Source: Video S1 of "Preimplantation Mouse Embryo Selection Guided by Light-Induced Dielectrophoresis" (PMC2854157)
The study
The authors place live preimplantation mouse embryos (hybrid C57BL6 x DB2 F1 females mated to C57Bl6 males) in an optoelectronic tweezers chip. Light projected on a photosensitive layer, with an electrical bias, creates local electric field gradients that can pull embryos towards the light or push them away. They ask whether this response relates to developmental stage and culture medium.

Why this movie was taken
It illustrates the assay, in successive parts separated by text cards: a 1-cell embryo, a late blastocyst, then several 1-cell embryos handled in parallel with one light pattern each. Brightfield view from above through a 5x objective; no fluorescent marker. Bright rectangles are projected light. Embryos sit in low-conductivity medium; bias 20 Vppk, 100 kHz. In the single-embryo assay the stage is moved relative to the light pattern, so the background may shift. No clock or scale bar is visible in the two frames checked; the frame interval is not stated.

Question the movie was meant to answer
How does each embryo move, if at all, relative to the light pattern, and can several embryos be controlled independently?

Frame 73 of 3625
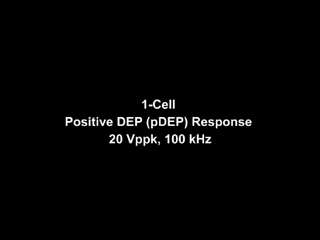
The system is a fertilised mouse egg, a single large cell inside a porous glycoprotein coat, the zona pellucida. Its thin lipid membrane acts as an electrical insulator around an ion-rich cytoplasm, whose composition is maintained by ion pumps and channels. The zygote cannot swim or sense the projected light. Light makes the photosensitive layer conduct locally, concentrating the applied field there, and the embryo moves only if that uneven field polarises it.

In other cells, an alternating field near 100 kHz can partly couple through the membrane's capacitance into the cytoplasm. If the zygote becomes more polarisable than the low-conductivity medium, it should be drawn toward the strong field at the light (positive dielectrophoresis); if less, pushed away. The response therefore probably reads membrane area and integrity, along with internal ion content. A late blastocyst may respond differently because a sealed trophectoderm epithelium encloses its fluid-filled cavity, so comparing the two stages tests whether development changes the embryo's electrical properties.

No embryo is in view yet. The card announces a 1-cell embryo with a positive response at 20 Vppk and 100 kHz, which is the authors' label; attraction has still to be seen as the zygote following the light.

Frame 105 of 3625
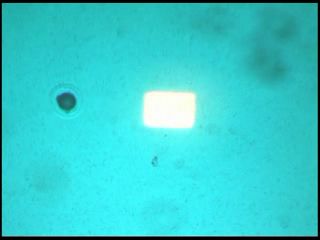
The zygote is now in view as a single dark, compact cell with no cleavage furrow, held inside the paler ring of its zona pellucida. The clear gap between them is the perivitelline space. The zona is porous, so the low-conductivity medium probably fills much of this gap. That would leave the plasma membrane as the main electrical barrier, with the zona carried along as a passive shell. The cell looks dark probably because its thick, granule-rich cytoplasm refracts and scatters the transmitted light. Its slightly angular outline could reflect mild shrinkage or an unresolved polar body, and this view cannot separate them.

The zygote lies between two and three zona diameters from the nearest edge of the light. Field gradients are steepest near that edge and weaken with distance, so it may feel little pull here. With only one view of the embryo so far, no attraction has been shown, and the frame does not tell whether the bias is on.

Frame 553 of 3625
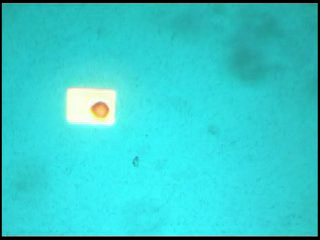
The zygote is now held by the light, as positive dielectrophoresis predicts. Once the pattern was moved beside it, the cell crept in from the edge by about 0.8 of its own diameter, slowing toward the middle, while pattern and chip-fixed debris were both still. As the stage then carried the chip past, the zygote stayed with the pattern, crossing about two and a half cell diameters relative to the debris. It lagged until roughly three-quarters of it hung outside the trailing edge; when the stage paused, it was pulled back in by about 0.7 diameters. When the stage reversed, the cell first travelled with the chip across the patch, then trailed at the opposite edge and was drawn inward again. Inward movement from opposite edges while the chip is still argues against steady drift or simple carriage by the medium, though light-driven fluid flow could contribute.

The pull is therefore probably strong near the steep-field edge and weak in the middle of the patch, where surface friction lets the chip carry the cell. The bias is probably on, with the field polarising ion-rich cytoplasm behind a largely intact membrane. The zygote remains compact and uncleaved; its paler look is backlighting, not lost contents.

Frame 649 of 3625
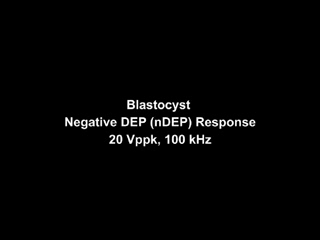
The zygote keeps being drawn into the light, completing its third inward creep under a still pattern. With chip-fixed debris motionless, the cell moves in from near one side by roughly a third of its own diameter, slowing as it nears the middle. Stage movement cannot explain this, and the repeat from the opposite side to the first two entries makes a one-way drift unlikely. The slowing fits positive dielectrophoresis, because field gradients are probably shallower away from the edge, leaving drag and friction to dominate; light-driven flow remains possible. The zygote stays uncleaved and keeps the same orientation, with no visible swelling or lysis.

The card now announces a blastocyst with a negative response at the same voltage and frequency, not yet seen. In mouse blastocysts, tight junctions seal the trophectoderm while ion pumping draws water into the cavity. Current crossing that epithelium meets apical and basal membranes in series, which could lower effective capacitance and shield the ion-rich cavity, perhaps making the embryo less polarisable than the medium. Movement away from approaching light would support the label, though one embryo cannot isolate stage from individual differences.

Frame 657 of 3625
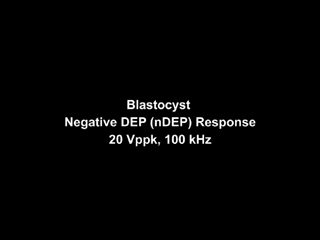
No embryo is in view and the same blastocyst card remains, so this interval says nothing new about how a blastocyst polarises. The negative response is still the authors' label.

The voltage and frequency match those given for the zygote, so a reversed response would probably reflect the embryo's own electrical properties, provided the medium's conductivity is also the same. The useful test is whether the blastocyst retreats from an approaching light edge while chip-fixed debris shows that the stage is still, or moves relative to that debris. A blastocyst that simply travelled with the chip would be showing no detectable response, or adhesion to the surface, rather than repulsion.

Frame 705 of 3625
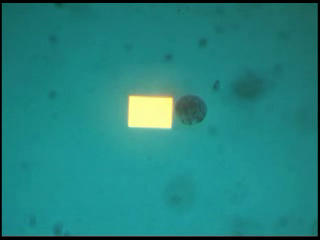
The embryo is now a late blastocyst by the authors' label. Its mottled, granular body would fit many small cells, unlike the zygote's single compact mass. It fills its round outline with no clear perivitelline gap, as expected when cavity fluid presses the trophectoderm against a thinned zona. However, neither a distinct cavity nor an inner cell mass can be made out. The cavity may be hidden by overlying cells or focus, or partly collapsed, as blastocysts in culture sometimes do; a collapse that persisted would normally reopen a gap under the zona.

The blastocyst sits just outside the light, less than a tenth of its diameter from the edge, where field gradients should be steep. The zygote was pulled inward from such an edge, so this position is compatible with repulsion. It could equally reflect placement, adhesion, weak polarisation or a bias not yet applied. This first view shows no movement, so repulsion remains untested.

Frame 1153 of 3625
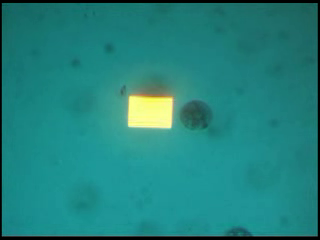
The blastocyst is being pushed away from the light, as negative dielectrophoresis predicts, and it spins while this happens. The stage carried chip-fixed debris about three embryo diameters past the pattern, a path that would have taken the embryo into the light, yet it stayed just outside the same edge. During steady transport the gap settles to about a tenth of a diameter; when the stage pauses, the embryo backs off to about 0.4. A repulsive force therefore probably balances drag or friction near the edge. Along the edge, the embryo shifts with the chip, so it resists mainly the approach to the light. A second round, mottled body, possibly another embryo, travels with the chip far from the light, so the resistance is local unless that body is stuck.

A dark mark on the embryo crosses its face, disappears and returns every 70 to 90 frames, about six turns in all, around an axis roughly parallel to the light's edge. This is some five times faster than rolling on the passing chip would require, and turns are slowest when the gap is widest. The rotation therefore probably comes from a torque of the uneven field or from circulating light-driven flow. Other mammalian cells also spin beside a light spot in such chips, with flow proposed as a repulsive force at its boundary and the cause of spinning unsettled [PMC3540069]. Flow could thus share in the repulsion.

The blastocyst is thus probably less polarisable than its medium, consistent with trophectoderm shielding but not proof of it. Its size holds steady.

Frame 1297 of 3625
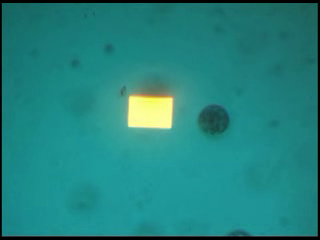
The blastocyst is now being pushed away from a stationary light, the longest retreat yet under a still stage and the mirror image of the zygote's inward creep. With chip-fixed debris motionless, the embryo retreats by a little over half its diameter, widening its gap to the edge from about a fifth to four-fifths of a diameter. Stage motion cannot account for this, and the distant second body barely shifts, so a shared drift is unlikely.

The retreat is roughly twice as fast in the first half as in the second. That fits negative dielectrophoresis weakening as field gradients fall off, leaving drag and friction to dominate. Outward light-driven flow would also fade with distance, and stuck debris cannot rule it out.

The blastocyst keeps spinning in the same sense, but more slowly as it moves away: a turn now takes about 115 frames, against about 70 close to the edge. Per turn it travels only about half a diameter, whereas rolling without slip would carry it about three, so it slips as it spins and friction on its underside is not what turns it. Rotation and repulsion thus weaken together with distance, as expected if both depend on the local field or flow. It stays round and similar in size, with no visible collapse or hatching, so the whole embryo moves without obvious damage.

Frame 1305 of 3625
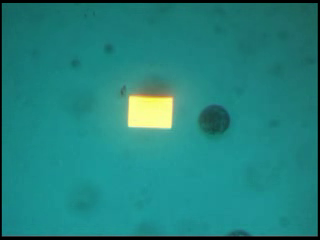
The blastocyst is still just outside the light, with a gap of about four-fifths of its diameter. Any further retreat is at most a few hundredths of a diameter, which is what the slow creep seen up to now would add over so short an interval. The embryo is therefore probably still edging outward rather than at rest, because the repulsive force this far from the edge is only weakly above drag and surface friction.

It does not drift back toward the light, so nothing suggests that its polarisation has switched sign toward attraction. However, a resting embryo would look the same with the bias off. The trophectoderm-bounded body keeps its round outline and size, with no sign of collapse. The interval covers less than a tenth of a turn at its latest spinning rate, so it cannot show whether the rotation continues.

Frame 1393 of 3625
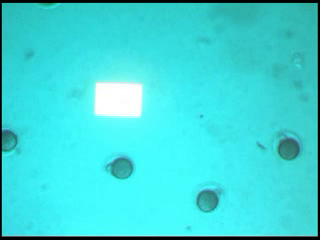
The system is now a group of zygotes, offering a test of whether several cells polarise alike while each can be steered alone. Three are fully in view and a fourth is cut by the field edge, all with a smooth, compact, uncleaved cell. Where the zona shows, the cell lies off-centre within it, leaving a wider perivitelline space on one side. A small rounded body sits beside the zygote nearest the light, with fainter structures in the gaps of the others. These are probably polar bodies, the small products of unequal meiotic divisions, although fragments could look similar. Dielectrophoretic force grows with volume, so such a small body should add little pull, but it could mark rotation.

Only one light pattern is present, nearly two cell diameters from the nearest zygote and farther from the rest. The field gradient is probably weak at all of them. No attraction or independent control has been shown yet, and the bias may be off.

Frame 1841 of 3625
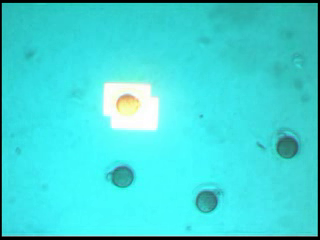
The first of these zygotes is now steered by light alone, answering to attraction like the earlier single zygote. Chip-fixed debris stays still while the cell, first cut by the field edge, follows the moving pattern by five to six diameters, including a turn. It rides at or beyond the trailing edge, and the light twice gets fully ahead of it. On the first occasion the waiting pattern draws the cell in from about 0.2 diameters outside the edge, and the cell speeds up about threefold as it enters. That acceleration fits a pull reaching a little beyond the patch and strongest at the edge, where the field gradient is steep, while drag and friction cause the lag. A second, overlapping pattern has now appeared and the first has been shifted back over the cell, so its central position is not all its own movement.

The two distant zygotes barely move, showing selective transport. The nearest one drifts about 0.4 diameters away from the moving pair as they pass and afterward. Repulsion between side-by-side polarised cells or fluid flow could cause this, but background drift is possible. Simultaneous independent control remains untested. The transported zygote stays round and uncleaved, without visible lysis.

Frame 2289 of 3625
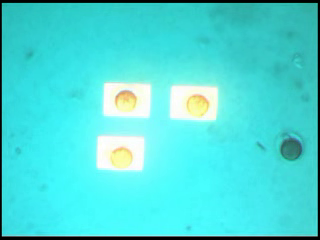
Three zygotes are now held at once, each by its own light, so independent control is shown as holding two cells while steering a third. The second zygote has been gathered about one diameter from its former place; under a still pattern it then creeps inward by about 0.4 diameters and settles. The third enters its light from just outside the edge, then follows it over four diameters past motionless chip debris, at times mostly outside the trailing edge, while the other two stay put. The shared response suggests that all three cells keep ion-rich cytoplasm behind intact membranes, making them more polarisable than the medium.

Material beside the third cell, possibly a polar body, changes bearing during transport, so the embryo probably rotates. The unlit fourth zygote shifts about 0.2 diameters away as the third passes. At nearly four diameters' separation, direct dipole repulsion should be weak, so fluid flow is likelier. All remain uncleaved, without visible lysis.

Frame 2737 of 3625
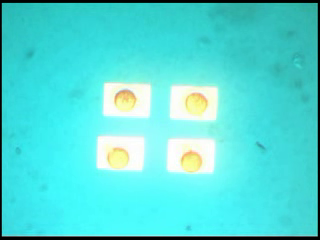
The fourth zygote now answers to the light as well, so all four cells in the group have shown attraction, and three stay corralled while the last is steered. It does not move when its pattern appears about two and a half diameters away, supporting a short-range force. Once reached, it follows the pattern for about five diameters past fixed chip debris, riding partly outside the trailing edge, then settles inside as the light stops.

During transport, the visible perivitelline gap lies behind the cell, away from the light. The pull therefore probably acts mainly on the cell, pressing it against the leading side of a passively carried zona, although whole-embryo rotation could look similar. A rod of debris pivots in place as the pair passes and swings back afterward, so local field or flow reaches beyond the lit area.

The neighbour in the same row shifts about 0.15 diameters away as the fourth arrives, yet stays trapped. Attraction to its own light evidently outweighs any repulsion or flow. All four remain uncleaved, without visible lysis.

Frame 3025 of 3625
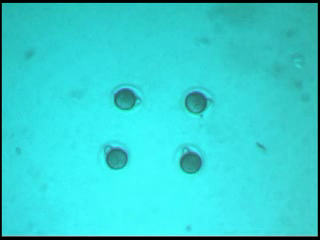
Switching the patterns off frees the four zygotes from their traps, and a weak interaction between them probably takes over. With chip debris still, the two rows creep apart, each cell moving outward by about 0.1 diameters. When the light returns, all four are drawn back by a similar amount, including one slightly overhanging its edge; after the second switch-off, the rows begin separating again.

Opposite movement rules out shared drift. If the bias stays on, side-by-side cells become parallel dipoles and repel; in a similar chip, like particles were measured to repel each other [PMC12245005]. The paired rows are closer (about 2.6 diameters) and separate by about 0.2 diameters in all, whereas neighbours within a row (about 3.3) separate less, from almost nothing to about 0.1. That fits a steeply short-range force. Residual flow remains possible.

Without backlighting, the cells look dark and compact again, uncleaved and unlysed. Each has a small rounded body beside it, probably a polar body, keeping nearly the same bearing throughout, so none spins as the blastocyst did beside its light. The cells also stay off-centre in their zonae, so the earlier gap need not reflect light pulling on the cell; the polar body may help maintain it.

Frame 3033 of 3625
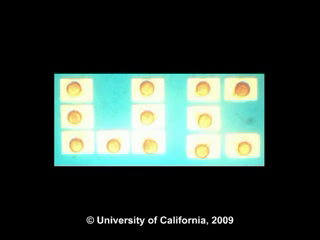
The zygote-like embryos appear here as twelve single bodies, one per light patch, spelling "UC". The movie has cut away from the four freed cells, so their slow separation was not followed further, and no embryo is seen moving into this arrangement. If it is one real field rather than a montage, attraction can hold many cells in a dense array. Neighbours in a column sit about two cell diameters apart, closer than the paired rows that drifted apart when the light was removed. Each cell's pull toward its own light would therefore outweigh any repulsion between polarised neighbours.

Several cells, mostly in the bottom row, rest off-centre. This probably reflects weak gradients inside a patch, where friction can leave a cell short of the middle. No cleavage is evident. One cell is darker and another slightly angular, perhaps from denser cytoplasm, an overlapping polar body or early damage; backlighting washes out the zonae and prevents a choice. Differences in embryo health cannot be judged from holding alone.

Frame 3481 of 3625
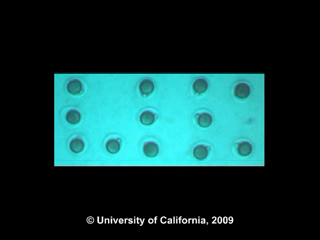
The lights switch off, return and go off again, and the twelve zygotes probably alternate between being held by attraction to light and being pushed apart by weak repulsion between polarised neighbours. In the first dark phase, the three upper cells with a neighbour directly below move outward by about 0.3 diameters while debris stays still, and two lower cells move the opposite way. Restored light draws them back, then the outward drift begins again.

The middle cells hardly move, as expected if pushes from above and below cancel. The upper cell with an empty space below also shifts little. Some other lower cells barely move, so friction, adhesion or residual flow must contribute, and repulsion requires the bias to remain on.

The continuous unlit background argues against a montage. Small bodies, probably polar bodies, sit beside most cells within their zonae, so one could explain the earlier angular outline. The darker zygote stays darker without backlighting, probably reflecting denser or thicker cytoplasm, but still recognisably uncleaved. No cell visibly lyses.

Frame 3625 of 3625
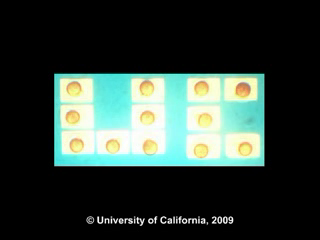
The zygotes are recaptured once more, so attraction to the light survives repeated release. While the patterns are off, three upper cells with a neighbour directly below drift outward by another tenth of a diameter or so. When the patterns return, those cells and the overhanging lower one move inward by about 0.2 diameters, most of it early and then slowing, while debris stays fixed. That fits a pull that is strong at the patch edge and fades inside it.

The middle cells barely move and sit near mid-patch vertically, whereas many end cells settle toward the outer side. Light attraction may be balancing repulsion between polarised neighbours, although lower cells with no neighbour directly above are also off-centre, so friction or flow must contribute.

The reversible response suggests that the membranes still insulate the cytoplasm. The darker zygote hardly moves and stays centred, so this cycle does not test its response. No cell cleaves or visibly lyses, but developmental health remains unmeasured.

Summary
An alternating field polarises each embryo through its insulating membranes, and light makes that field locally uneven. If the embryo is more polarisable than its low-conductivity medium, it is drawn to the light; if less, it is repelled. Times are frame numbers, because no interval is given.

The single zygote crept into a still pattern, stayed with the light as the stage moved (105–553), then crept inward again (by 649). The blastocyst kept outside the edge during transport while spinning about six times (705–1153), then retreated from a stationary light, its spin slowing with distance (by 1297) and its retreat slow but probably still continuing at the end (1305). Four zygotes were captured and steered one after another (1393–2737), drifted apart slightly when the lights went off, and were drawn back when they returned (by 3025). Twelve zygotes, already arranged as "UC", repeated this release and recapture (3033–3625).

Zygote attraction probably reflects ion-rich cytoplasm behind intact membranes. Blastocyst repulsion may reflect shielding by the sealed trophectoderm. No cell visibly cleaved or lysed.

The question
The movie answers clearly how these embryos move. The zygote moves toward light (553, 649) and the blastocyst away (1153, 1297); movement under still patterns, with chip debris fixed, excludes stage motion. Independent control is also clear: one zygote was steered while others stayed trapped (1841–2289, and 2737 with three held). However, simultaneous steering along different paths was not seen, and the "UC" assembly was not shown.

The wider link to development is answered only partly. One blastocyst was tested, intermediate stages and other media were not, and no embryo's later development was followed. Light-driven flow may also contribute, especially for the spinning blastocyst, as no zero-bias control is shown.

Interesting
1. The blastocyst spins continuously beside the light, once per 70 to 90 frames near the edge and about 115 farther off (705–1297). This is five to six times too fast for rolling without slip, whereas the freed zygotes kept their polar bodies at nearly the same bearing (3025). A torque from the uneven field or circulating flow could turn it, and flow could also add to the repulsion. Other mammalian cells spin in such chips, faster at higher voltage and depending on distance from the light [PMC3540069]. Confidence is high for the spin, low for its cause. Vary voltage and frequency, and track beads for flow.

2. Released zygotes move apart, mainly between close neighbours, while middle cells of the "UC" columns barely move (3025, 3481). Polarised cells may repel one another, which could limit array density. Confidence is moderate, because some lower cells do not fit. Test by varying spacing with bias on and off, using beads to track flow.

3. One zygote is darker than the other eleven, even without backlighting (3481–3625). It could have denser cytoplasm or early damage, or simply be thicker along the light path. Confidence is high for the difference, low for its cause. Measure its capture speed, stain for membrane integrity and mitochondria, then culture it to blastocyst.

